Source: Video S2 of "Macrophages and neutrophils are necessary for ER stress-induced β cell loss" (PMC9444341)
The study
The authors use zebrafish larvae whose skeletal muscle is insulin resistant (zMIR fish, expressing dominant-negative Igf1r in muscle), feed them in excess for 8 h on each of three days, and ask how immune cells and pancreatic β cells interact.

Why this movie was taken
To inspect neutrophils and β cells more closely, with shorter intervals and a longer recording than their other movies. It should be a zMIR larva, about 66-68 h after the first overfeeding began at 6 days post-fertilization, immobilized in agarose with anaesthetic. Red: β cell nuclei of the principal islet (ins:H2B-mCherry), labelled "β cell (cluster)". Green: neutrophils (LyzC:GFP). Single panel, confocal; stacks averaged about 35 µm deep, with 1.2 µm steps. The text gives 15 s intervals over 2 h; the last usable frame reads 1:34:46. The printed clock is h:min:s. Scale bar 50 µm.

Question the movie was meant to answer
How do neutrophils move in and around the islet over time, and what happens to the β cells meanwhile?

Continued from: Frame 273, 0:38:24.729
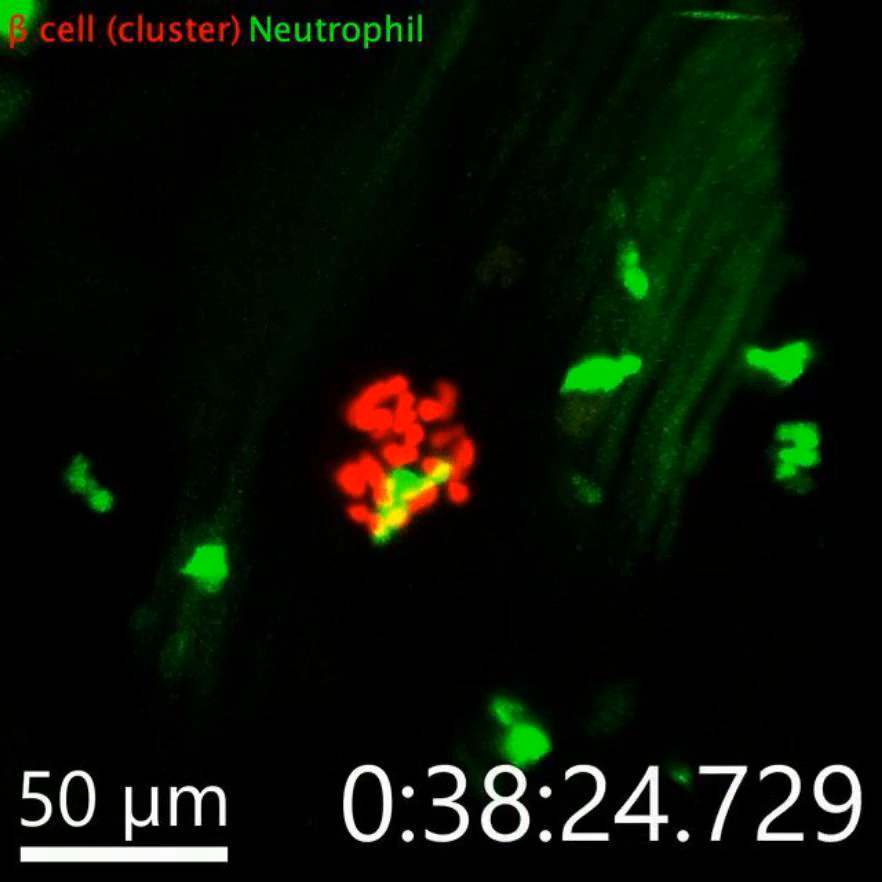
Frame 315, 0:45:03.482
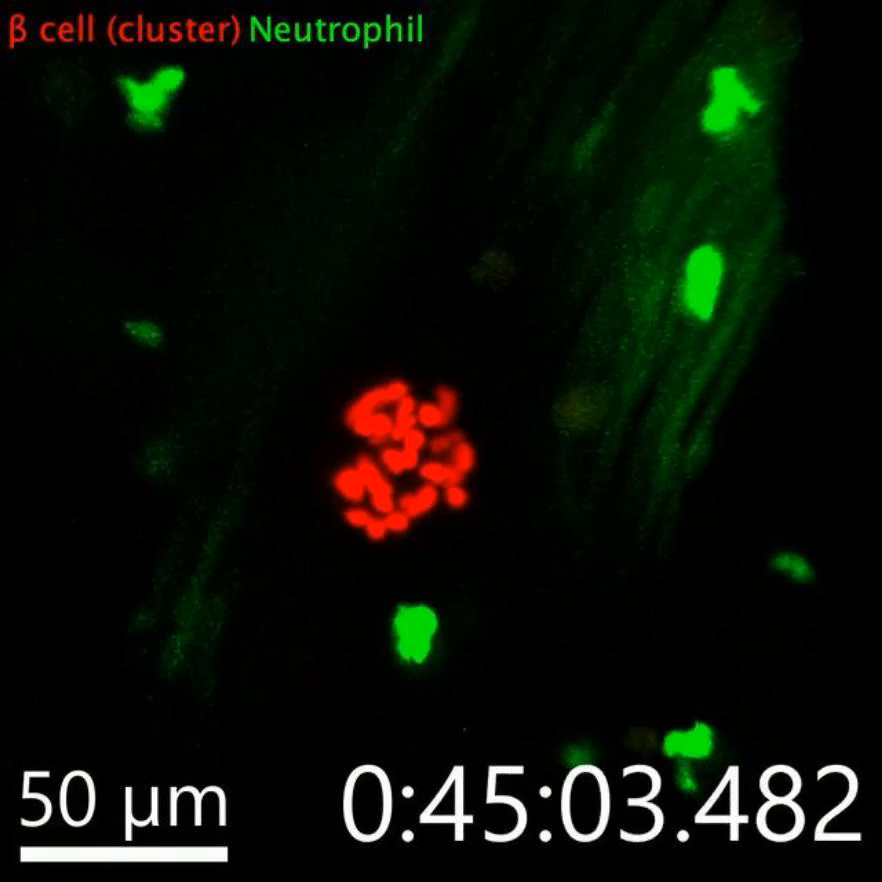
Neutrophils now engage the islet more deliberately, then all leave. The large neutrophil at the muscle crawls in at about 20 µm/min and touches the flank at 39:31, the best-supported approach from tissue so far. It appears to skirt the edge, slowing to roughly 6 µm/min by 41:22, as if adhering to or probing the surface. Two neutrophils lie there at 42:50; one trails from the lower margin at 43:57, and a compact cell now sits about 42 µm from the centre, probably moving off at near 20 µm/min. An islet attractant is more plausible, but capture was at most temporary.

GFP also occupies the nuclear gap at every sampled time from 38:24 to 42:50. One neutrophil stalled or adhering there, perhaps in a capillary, fits better than free flow, although replacement is possible. By 43:57 the gap is clear.

The neutrophil outside the muscle rests over 4 min before apparently crawling across it, so pausing is not unique to the islet. β cell nuclei remain intact after these longer contacts.

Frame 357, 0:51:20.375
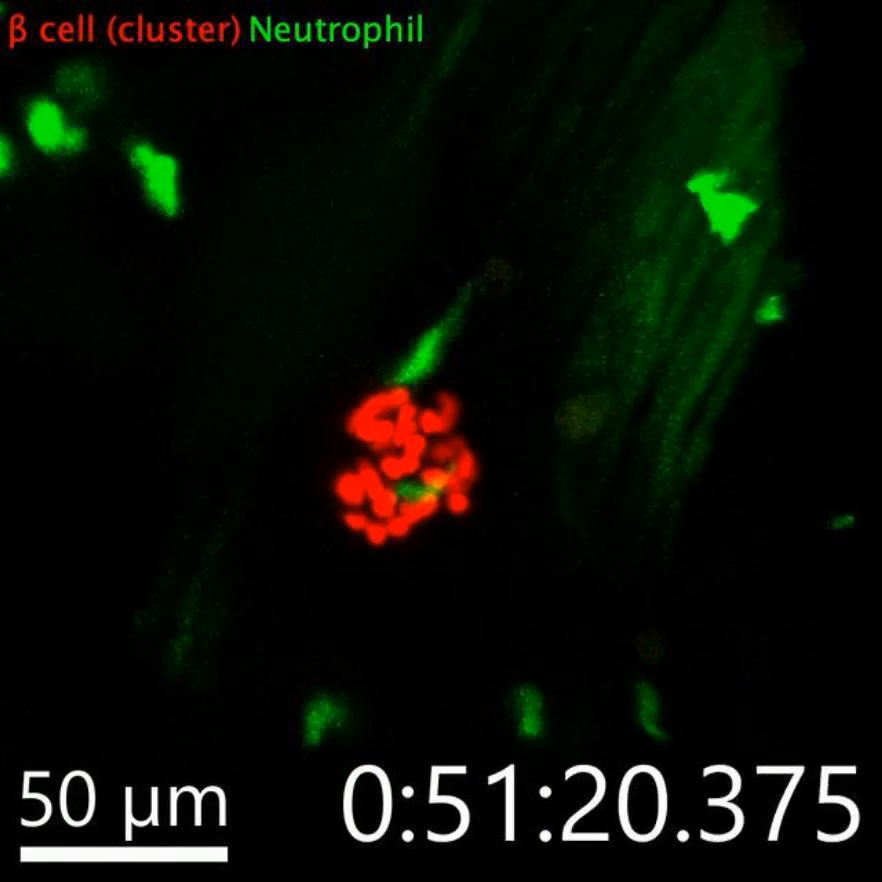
Neutrophils now dwell at the islet rather than flow through it. GFP reaches the lower margin by 45:47, extends into the nuclear gap by 46:54, and occupies both sites at every sampled time to 50:13. Now the margin is clear while the gap remains filled. Contacts over 4 min long suggest that at least two cells, or one stretched cell, stalled or adhered, although replacement remains possible. A hair-thin streak of about 30 µm elsewhere at 49:07 suggests blood flow continued, so the hold-up was probably local: adhesion or a narrow capillary. A new tapered neutrophil at the upper shoulder lies along the route used by earlier rods.

Tissue neutrophils are not captured. One apparently crosses the muscle at about 30 µm/min, slows to roughly 8 µm/min about 50 µm from the islet's centre, then speeds past. The cell below retreats from 42 to about 65 µm. Any attraction is therefore weak or selective. β cell nuclei remain intact.

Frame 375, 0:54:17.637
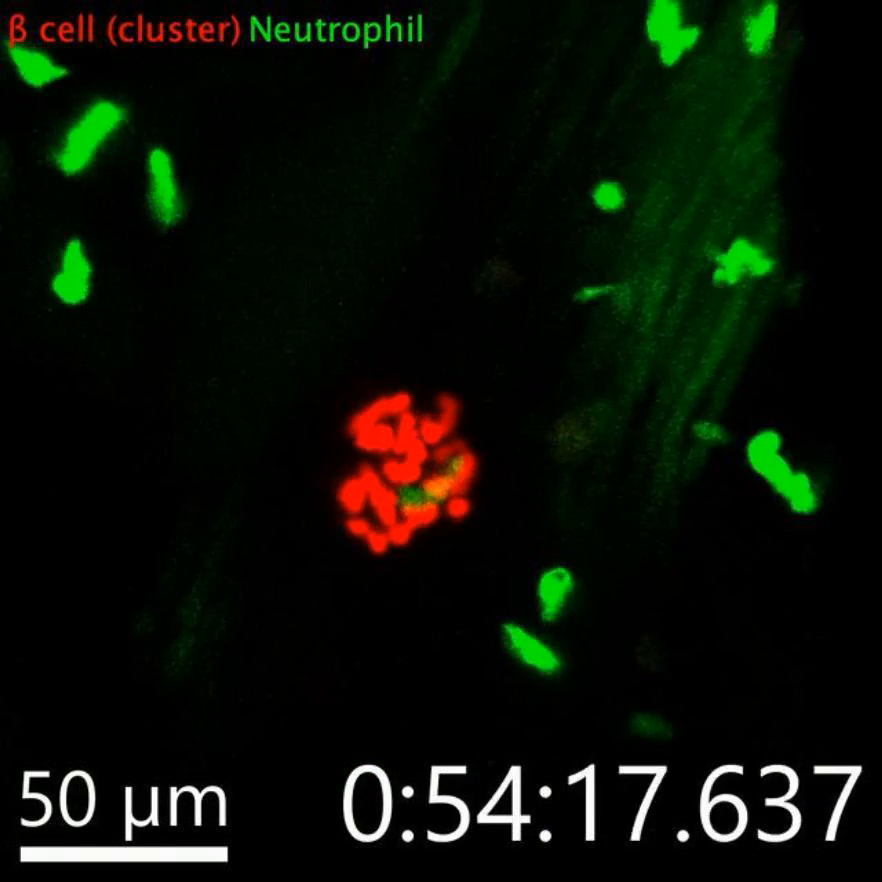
A neutrophil now seems settled at the islet: GFP occupies the nuclear gap at every sampled time, so this site has stayed filled for over 7 min, the longest hold yet. Its curved shape barely changes, favouring one adhered or trapped cell over a stream of replacements. The shoulder neutrophil is gone by 51:42, and no other cell is seen on the islet afterwards; a plugged capillary could explain both, but that is a guess.

Below the islet, two neutrophils converge to about 15 µm apart. One crawls across at roughly 19 µm/min; the other climbs from 65 to 46 µm from the centre, then nearly stops. Both get closer, but their meeting may reflect signals between neutrophils as much as an islet attractant.

Elsewhere, one neutrophil moves away along the muscle at about 15 µm/min, while others gather far from the islet. Several more appear near the muscle within 22 s, too fast for crawling, so delivery in blood or a change of depth is likelier than recruitment there. β cell nuclei remain intact despite the prolonged contact.

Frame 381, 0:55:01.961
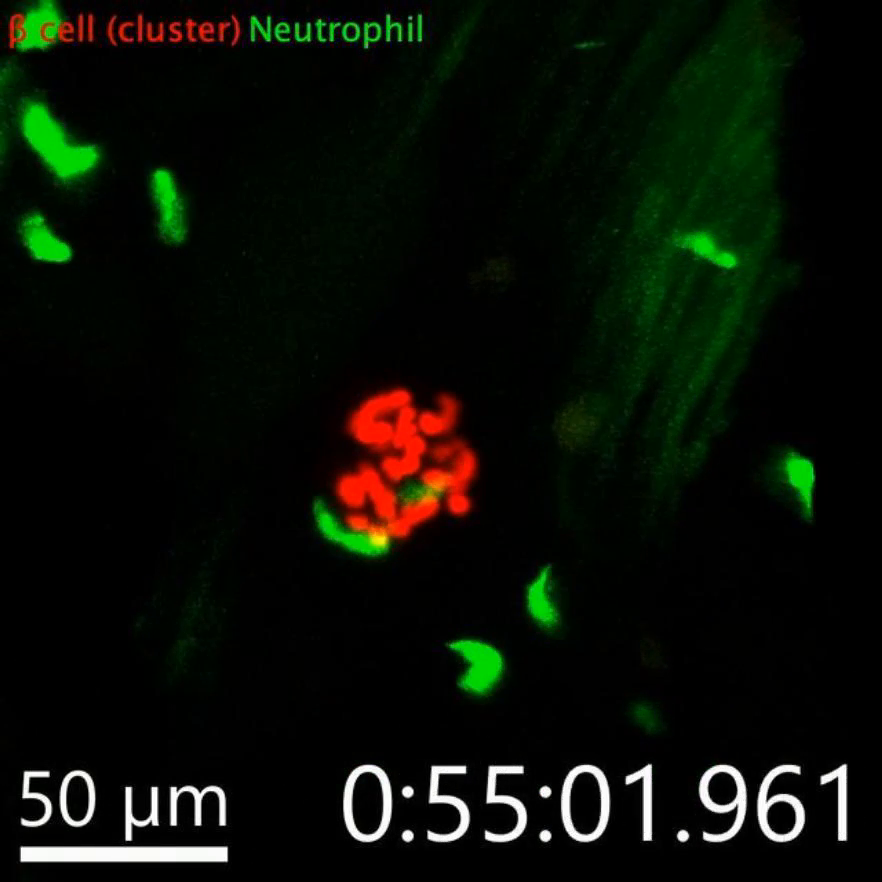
A second neutrophil now joins the one held at the islet. GFP still fills the nuclear gap, over 8 min after first reaching it; the end toward the flank dims now, as it has briefly before, so the cell probably stays stuck or adhered while its outline flickers. The newcomer is at the opposite lower margin by 54:39, then stretches into an arc about 20 µm long that follows the islet's outline. The nearest visible neutrophil was over 40 µm away 22 s earlier, too far to crawl, so it probably arrived by vessel or from another depth. That weakens my plugged-capillary guess, unless only one branch is blocked.

Below the islet, the pair separates from 15 to about 23 µm. One crawls past at roughly 16-22 µm/min without nearing the β cells; the other reshapes almost in place.

Most of the cells that appeared near the muscle are gone within 22 s, as expected of transit in blood, and a hair-thin streak appears nearby. β cell nuclei remain intact.

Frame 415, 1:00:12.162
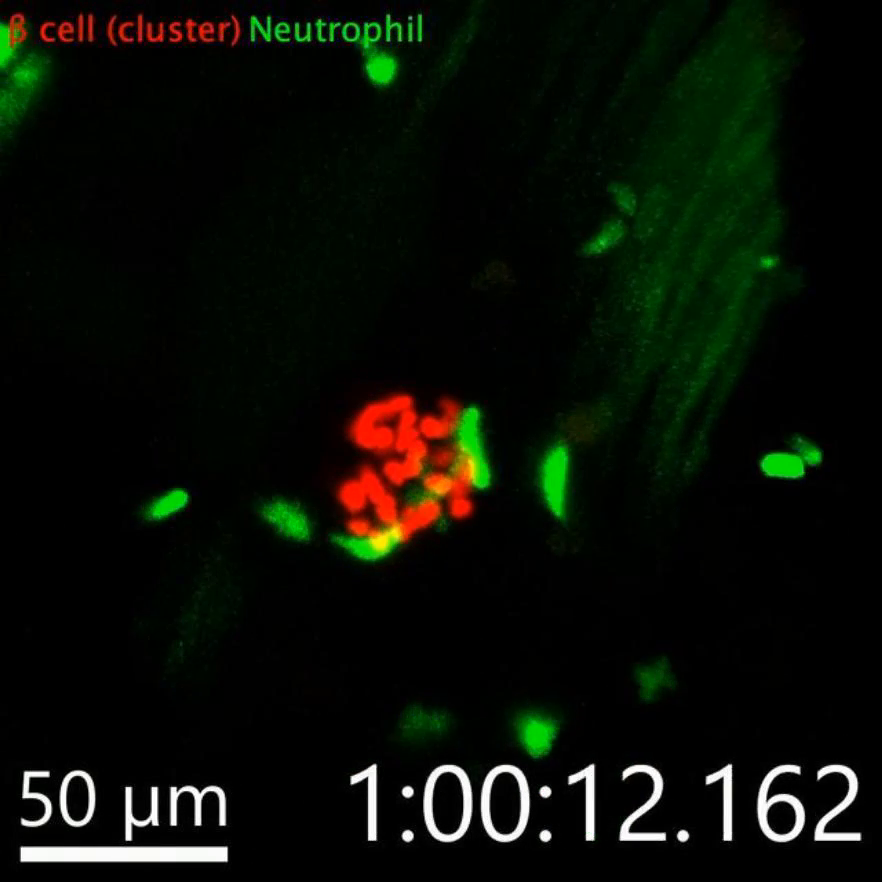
The islet is now holding at least two neutrophils while others crawl up to it, so both retention and local attraction look more likely. GFP fills the nuclear gap at every sampled time, over 13 min since it first reached there. The lower-margin cell draws in its outer end by 56:08, then keeps its place and shape for 4 min, as expected of adhesion or trapping.

One of the pair below the islet, which had seemed to be bypassing the β cells, crawls in at about 10-16 µm/min and touches the lower edge at 57:37. By 58:43 it is gone, leaving only faint GFP there; it may have left or moved deeper. Its partner retreats. Another neutrophil runs in at about 30 µm/min, stalls for over 2 min some 50 µm from the islet's centre, then turns away. A rod about 20 µm long now hugs the flank, while a neutrophil from the muscle lies about 36 µm from the centre. The response is therefore selective.

β cell nuclei remain intact.

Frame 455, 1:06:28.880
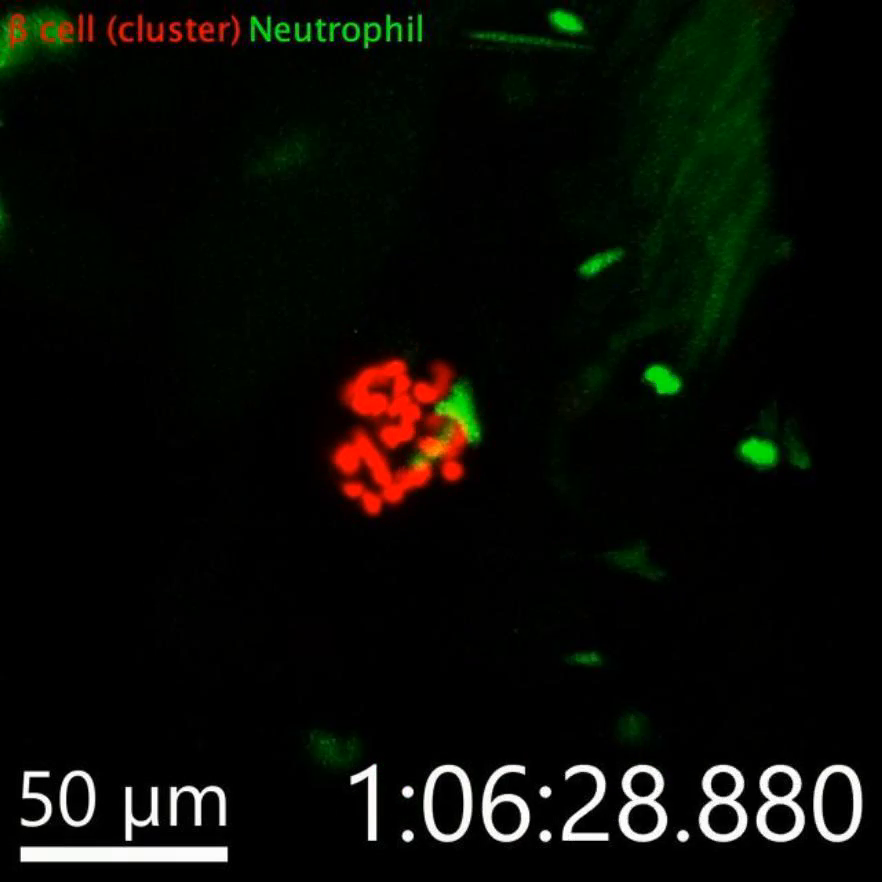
The islet keeps one neutrophil and releases the others, so the retention I inferred last time was temporary for most cells. The lower-margin neutrophil holds its place until 1:01:18, stretches toward the nuclear gap at 1:01:41 and is gone by 1:02:03, about 7 min after it arrived. The flank rod slides about 11 µm toward the shoulder at roughly 10 µm/min, as in crawling or slow movement along a vessel wall, and is gone by 1:03:09. GFP fills the nuclear gap at every sampled time, now over 19 min, while reshaping; one adherent or trapped cell still fits best.

The neutrophil about 32 µm from the islet's centre turns away at about 20 µm/min, then lingers some 70 µm off, weakening the case for attraction.

Between 1:06:07 and now, islet and muscle jump together by roughly 8-10 µm, undoing much of their earlier slow drift, and the muscle is seen at a different depth. The recording was probably paused and recentred rather than the animal twitching, so the neutrophil now on the flank and others near the muscle need not be sudden arrivals. The gap GFP and the β cell nuclei are unchanged across the jump, and the nuclei remain intact.

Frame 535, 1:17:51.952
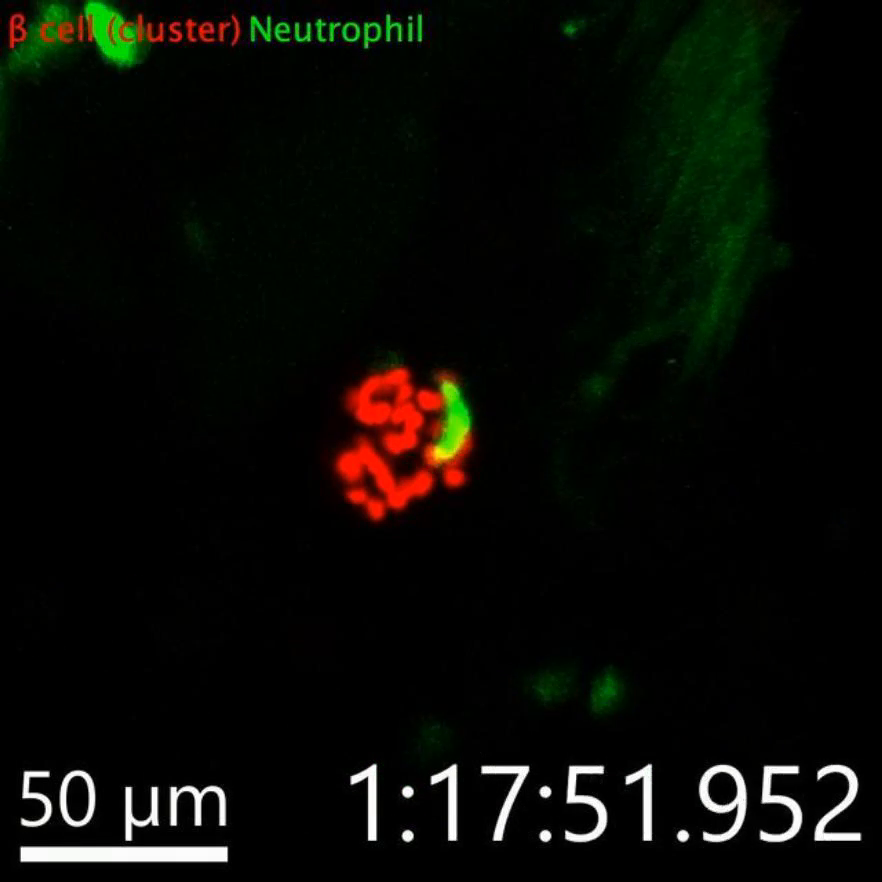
The islet finally releases its long-held neutrophil, which appears to leave by the shared route. GFP stays in the nuclear gap at every sampled time until 1:13:02, over 26 min after arriving, while other cells flash past at the lower margin (1:07:31, 1:09:35, 1:12:41) and along a hooked line off the flank (1:10:58). From 1:12:21 the held GFP stretches from gap toward flank; at 1:13:23 the gap is empty and a rod of similar brightness runs from flank to shoulder, sliding off the islet by 1:14:25. Everything is clear at 1:15:06. The hold was therefore reversible, as expected of temporary adhesion or trapping, and the slow exit favours one cell that frees itself.

Rapid traffic then resumes. A band nearly 30 µm long fills shoulder and flank at 1:15:48, GFP occupies flank and lower margin at 1:16:50 and shoulder to gap at 1:17:31, with the islet empty in between. The bright curved body of about 20 µm now between flank nuclei is therefore probably a recent arrival, though its depth is uncertain. The reused line still favours a vessel.

Tissue neutrophils remain indifferent. One apparently lingers 85-100 µm away for over 9 min, then disappears; a fainter one below wanders at roughly 4-5 µm/min without closing in. Hair-thin streaks at 1:14:04 suggest blood flow continues. β cell nuclei remain intact after this hold.

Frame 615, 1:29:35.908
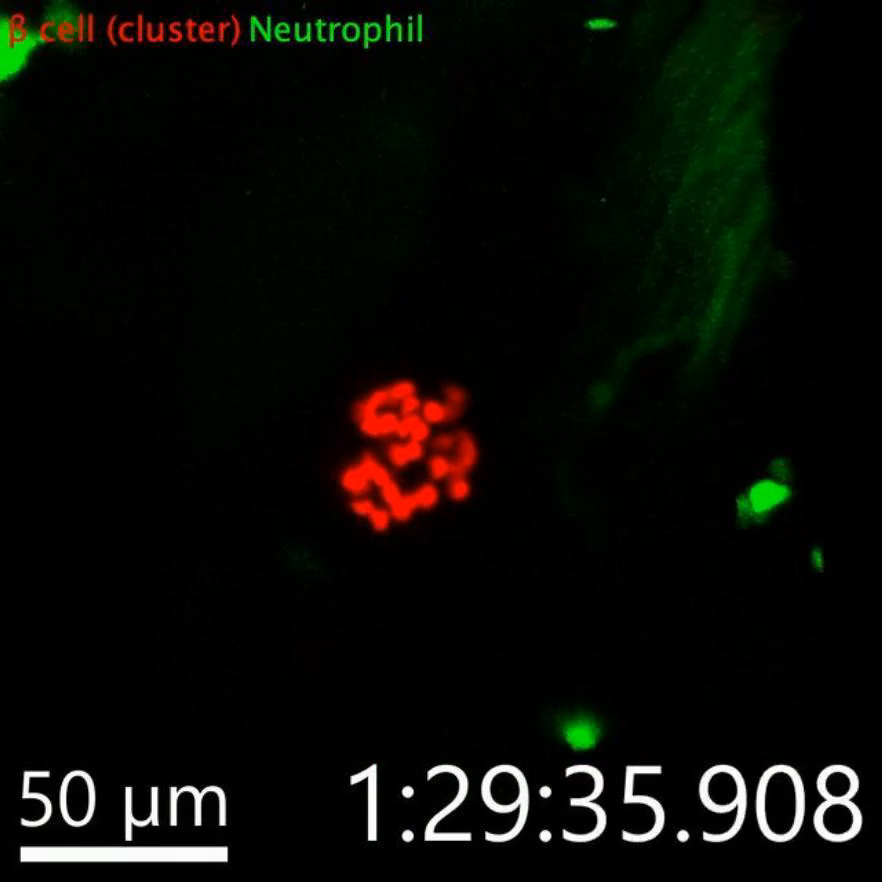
Neutrophil contact with the islet thins out into brief visits, so it still comes in bursts rather than as a growing infiltrate. The flank is filled at 1:18:33, 1:19:15 and 1:19:56 but clear at the times between, so several cells probably pass rather than one staying. By 1:19:56 GFP also lies at both ends of the lower margin. One neutrophil keeps its place at the lower edge from 1:19:56 to 1:22:21, over 2 min; at 1:22:42-1:23:02 GFP instead follows a hooked line off the flank. A rod about 20 µm long extends off the shoulder at 1:21:39, along the familiar route.

After the islet clears at 1:23:44, visits continue but most last a single sampled time at any one site: nuclear gap at 1:24:05, flank at 1:24:25 and 1:25:07, lower margin at 1:24:46, the hook at 1:25:27, gap at 1:26:50, a faint flank trace at 1:27:52, and lower margin at 1:28:54, shifting to the opposite flank at 1:29:15. The islet is empty from 1:25:48 to 1:26:30 and again now. Hair-thin streaks at 1:23:44 suggest blood still flows nearby, so passage in the circulation fits these short visits better than retention.

A neutrophil at the muscle crawls from about 84 to 70 µm from the islet's centre by 1:22:42, stays near that distance for 2 min and is gone from there by 1:25:07. Another lingers about 90 µm away. Any attractant therefore looks weak or intermittent. The flank nuclei, uncovered again, remain intact.

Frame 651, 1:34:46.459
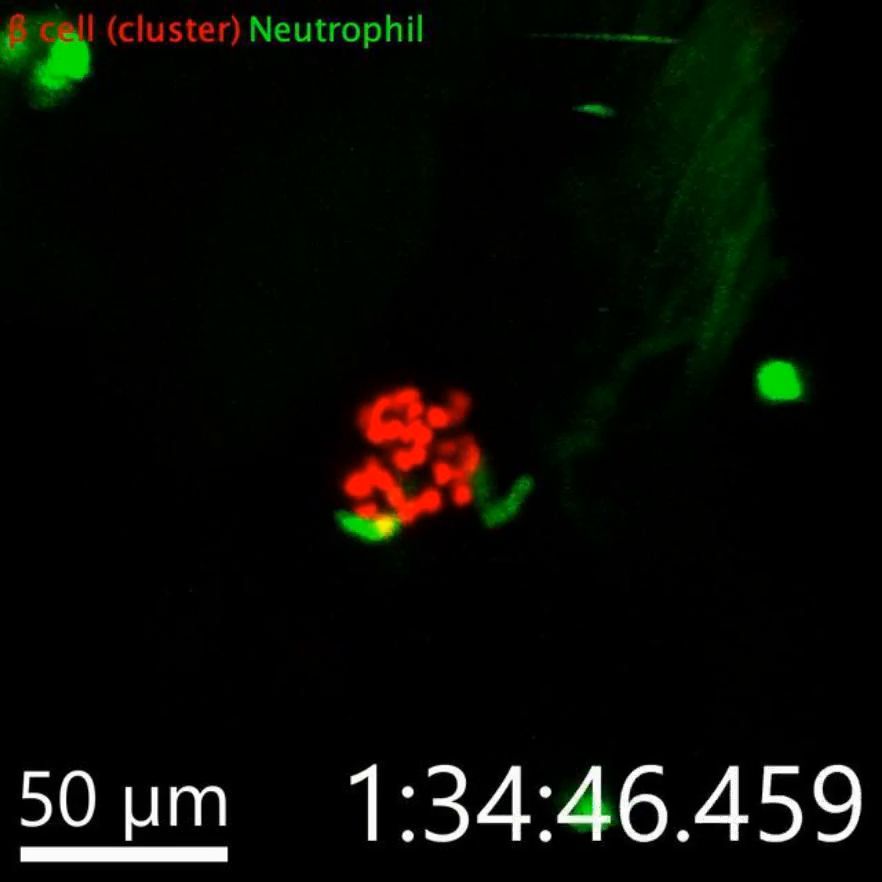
The islet again fills, empties and refills with neutrophils along fixed routes. One lies on the lower margin at 1:30:17. By 1:31:19 GFP overlaps the nuclei near the gap, and a hooked band about 35 µm long follows the flank and bends off the islet. GFP runs across the nuclei at 1:32:00, no neutrophil touches the islet from 1:33:03 to 1:34:05, the flank refills at 1:34:26, and now both the lower margin and the hook are reoccupied. The same bend, refilled after an empty period and seen in earlier visits too, is the best evidence yet that an unlabelled vessel shapes these cells. Three neutrophils lined up beside the muscle at 1:33:44, gone 21 s later, also suggest transit in blood.

One tissue neutrophil apparently crawls from about 85 to 52 µm from the islet's centre at roughly 8 µm/min, fading as it goes, while the one below retreats at about 4 µm/min, so attraction remains selective at most.

Over 95 min the islet receives repeated, sometimes prolonged contacts without lasting accumulation. β cell nuclei show no visible loss, fragmentation or division; H2B-mCherry only fades gradually, by about a quarter. Their signal is saturated, so subtle condensation would be missed, and neither insulin secretion nor slower β cell responses can be judged here.

